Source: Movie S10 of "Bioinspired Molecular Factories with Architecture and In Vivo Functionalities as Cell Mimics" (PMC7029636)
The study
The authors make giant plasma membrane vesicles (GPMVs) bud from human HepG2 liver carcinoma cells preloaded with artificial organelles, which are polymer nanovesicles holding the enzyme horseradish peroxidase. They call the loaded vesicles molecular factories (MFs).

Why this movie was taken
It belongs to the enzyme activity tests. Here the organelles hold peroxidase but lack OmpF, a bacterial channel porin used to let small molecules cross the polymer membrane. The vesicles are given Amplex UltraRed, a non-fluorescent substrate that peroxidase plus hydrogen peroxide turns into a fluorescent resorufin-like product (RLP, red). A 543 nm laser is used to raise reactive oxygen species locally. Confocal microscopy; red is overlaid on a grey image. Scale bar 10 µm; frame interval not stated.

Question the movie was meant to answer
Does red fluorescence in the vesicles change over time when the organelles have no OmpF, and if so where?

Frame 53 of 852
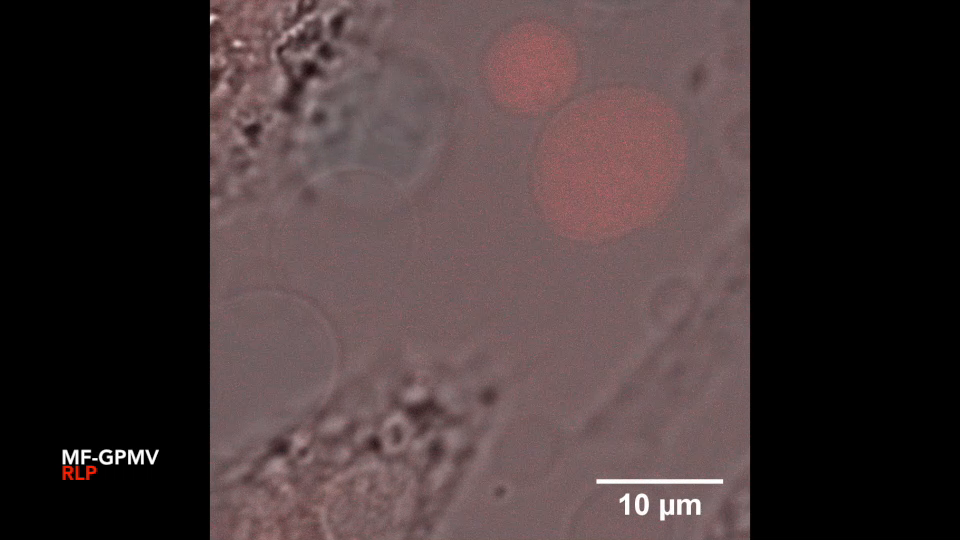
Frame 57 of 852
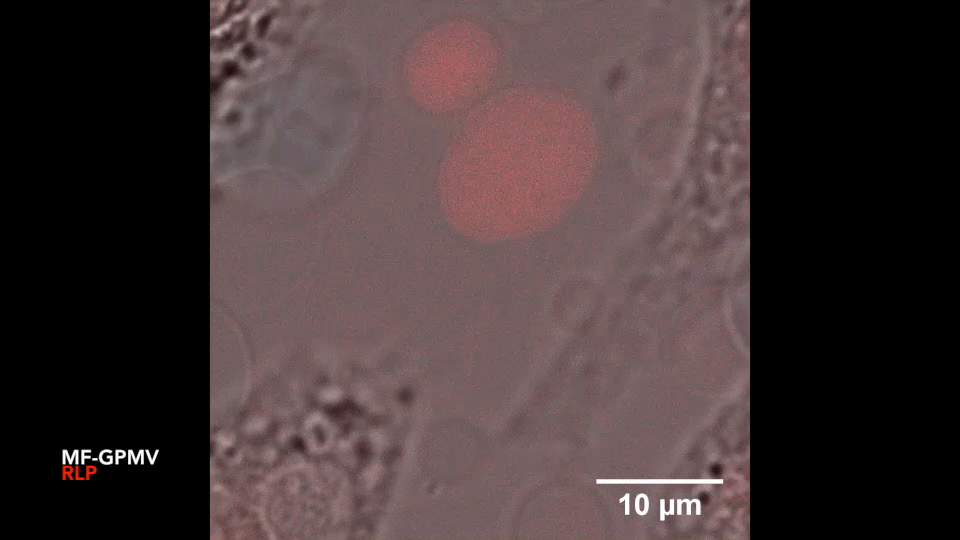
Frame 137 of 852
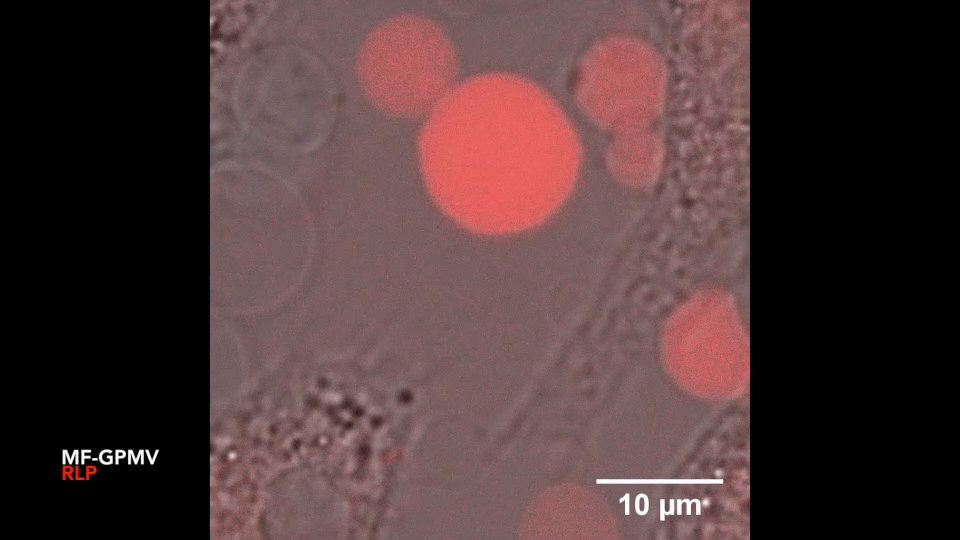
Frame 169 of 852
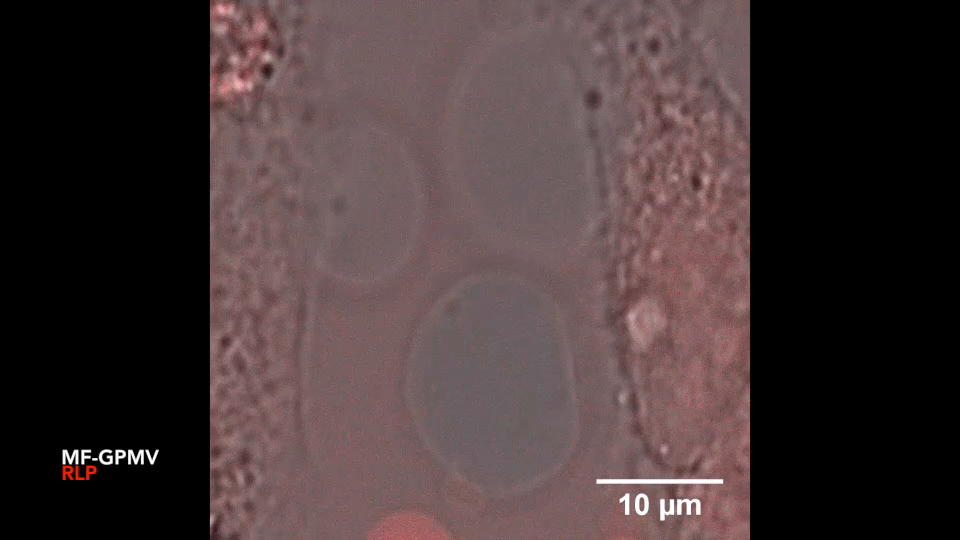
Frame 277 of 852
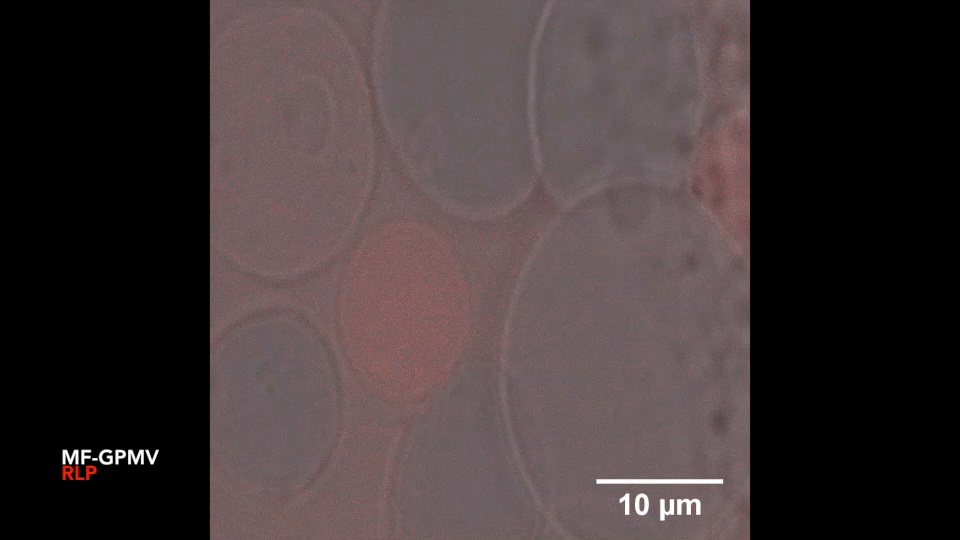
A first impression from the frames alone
Competent vesicles are nearly blank until scanned, so the reaction behaves as light-started, site by site. Seen: vesicles reached late still arrive only slightly to moderately above the medium, then brighten over repeated scans, although they shared the dish with earlier vesicles throughout. A reaction running since substrate addition should leave late sites already full. Inference: local light supplies a limiting oxidant (peroxide feeding peroxidase) or drives resorufin-sensitised photo-oxidation. This would make the vesicles optically addressable reactors. Focus and field movement complicate some starts, but rises continue while outlines hold still.

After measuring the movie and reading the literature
Vesicles light up only once the laser arrives
All ten vesicles measured on entry were faint when the laser first reached them and then brightened, at a rate that would have filled most of the later ones had it run while they waited, as expected from the authors' stated use of the laser to drive the reaction.

The test that matters most, the same vesicle with and without light, cannot be made here: the laser is both trigger and readout. What can be tested is whether each vesicle's rise begins when the moving field reaches it.

It does. Ten of ten brightening vesicles, from the first site to the last, read 15 units or less over medium at their earliest usable scans; nine were followed to 57-90. Extending the early slope back gives a start at a median of one scan before the vesicle was first seen, with no drift through the movie (rho -0.13). A clock shared by the whole dish would drift. Most responders fill in 13-20 scans, while the last had waited about 170.

Some measurements go the other way. One small bright object, not a large vesicle, is already bright on first sight at frame 447. Entry levels mixed over different scan counts increase with movie time (rho 0.81); at matched scan number the trend is weaker and not significant (rho 0.45). Some slow dark build-up is therefore possible. Rates also vary several-fold, and plateaus are clipped by the display.

The likely cause is the laser. Vesicles had two hours with substrate and peroxide, yet fill in roughly ten seconds under scanning. The authors say that they irradiated to raise reactive oxygen, and that fluorescence fell afterwards. Fig 5C plots such rises, apparently baseline-subtracted. So the idea is theirs; only the entry counts and aligned starts are added. Text and Methods disagree on 543 versus 561 nm.

Mechanism is untested. Light-driven self-amplifying oxidation of this class of substrate is known (PMC7954804). The early rise fits a line better than an exponential in nine of nine tracks, a lean towards a steady light-driven supply, whether through peroxidase or another sensitiser.

One point changes how the movie should be read. By eye, the Fig 5C image, with OmpF, is this movie's cluster, and the Fig 5D image, without OmpF, is from the file hosted as Movie 9. The files appear swapped against their captions. The other file has three weak rises, to 17-20 against 55-78 for the brightest tracks here by the same code. So the strong rises here probably show the active sample and do not contradict the paper's control.

Verdict: real, ordinary, and essentially in the source paper.

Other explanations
1) Direct photo-oxidation of the substrate, sensitised by its own product: about 25%. For: known chemistry under 535 nm light (PMC7954804). Against: simple form predicts exponential early growth, but a line fits better in 9 of 9 tracks; the file matching the no-OmpF panel responds weakly. Another sensitiser could be linear and is not excluded.
2) Slow dark reaction balanced by leakage, with light only speeding it: about 15% as the full account. For: authors say product leaks fast; the weak upward trend of entry levels. Against: it still needs light for the fast rise.
3) Liver carboxylesterase without peroxide (PMC4708625): under 5% for the rise; may add to the starting glow.
4) Focus or field movement: under 5%. It affects the cluster start, but rises continue in static outlines.
5) Display scaling: under 3%. Quiet vesicle and medium in the same frames stay low, though the quiet vesicle also drifts from -10 to +3.

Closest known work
Nearest: PMC7029636 (source, opened), which states and uses laser-driven conversion. Left as new: only the count of faint entries and the start aligned to entry.
PMC7954804 (opened in part): product-sensitised, autocatalytic photo-oxidation of Amplex Red at 535 nm in bulk wells. Same light-driven resorufin gain; here UltraRed in vesicles with a near-linear early rise.
PMC4708625 (opened in part): carboxylesterase converts Amplex Red without peroxidase or peroxide; cites Zhao, Summers and Mason 2012 on photo-oxidation, which I did not open. No light trigger.
PMC5854585 (abstract opening only): UV-triggered enzyme reactions in nested vesicles by pore formation.
PMC5859287 (abstract opening only): peroxidase polymersomes with gated porins, triggered by reduction.

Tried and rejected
First full-stack script failed on memory. Duplicate-file test: the two movies are not identical. Half-exit of the small round vesicle as a dark test: 89.9 at 351, 81.0 at 377, 70.9 at 435; half stayed in the scan and bleaching, leakage or clipping all fit. Start times from automatic tracks: many tracks begin after several unsegmented scans; replaced by manual readings. Entry level against movie time: confounded, redone at matched scan number. Plateau heights rejected because of clipping. Searches for a confocal paper on laser conversion gave no direct match.

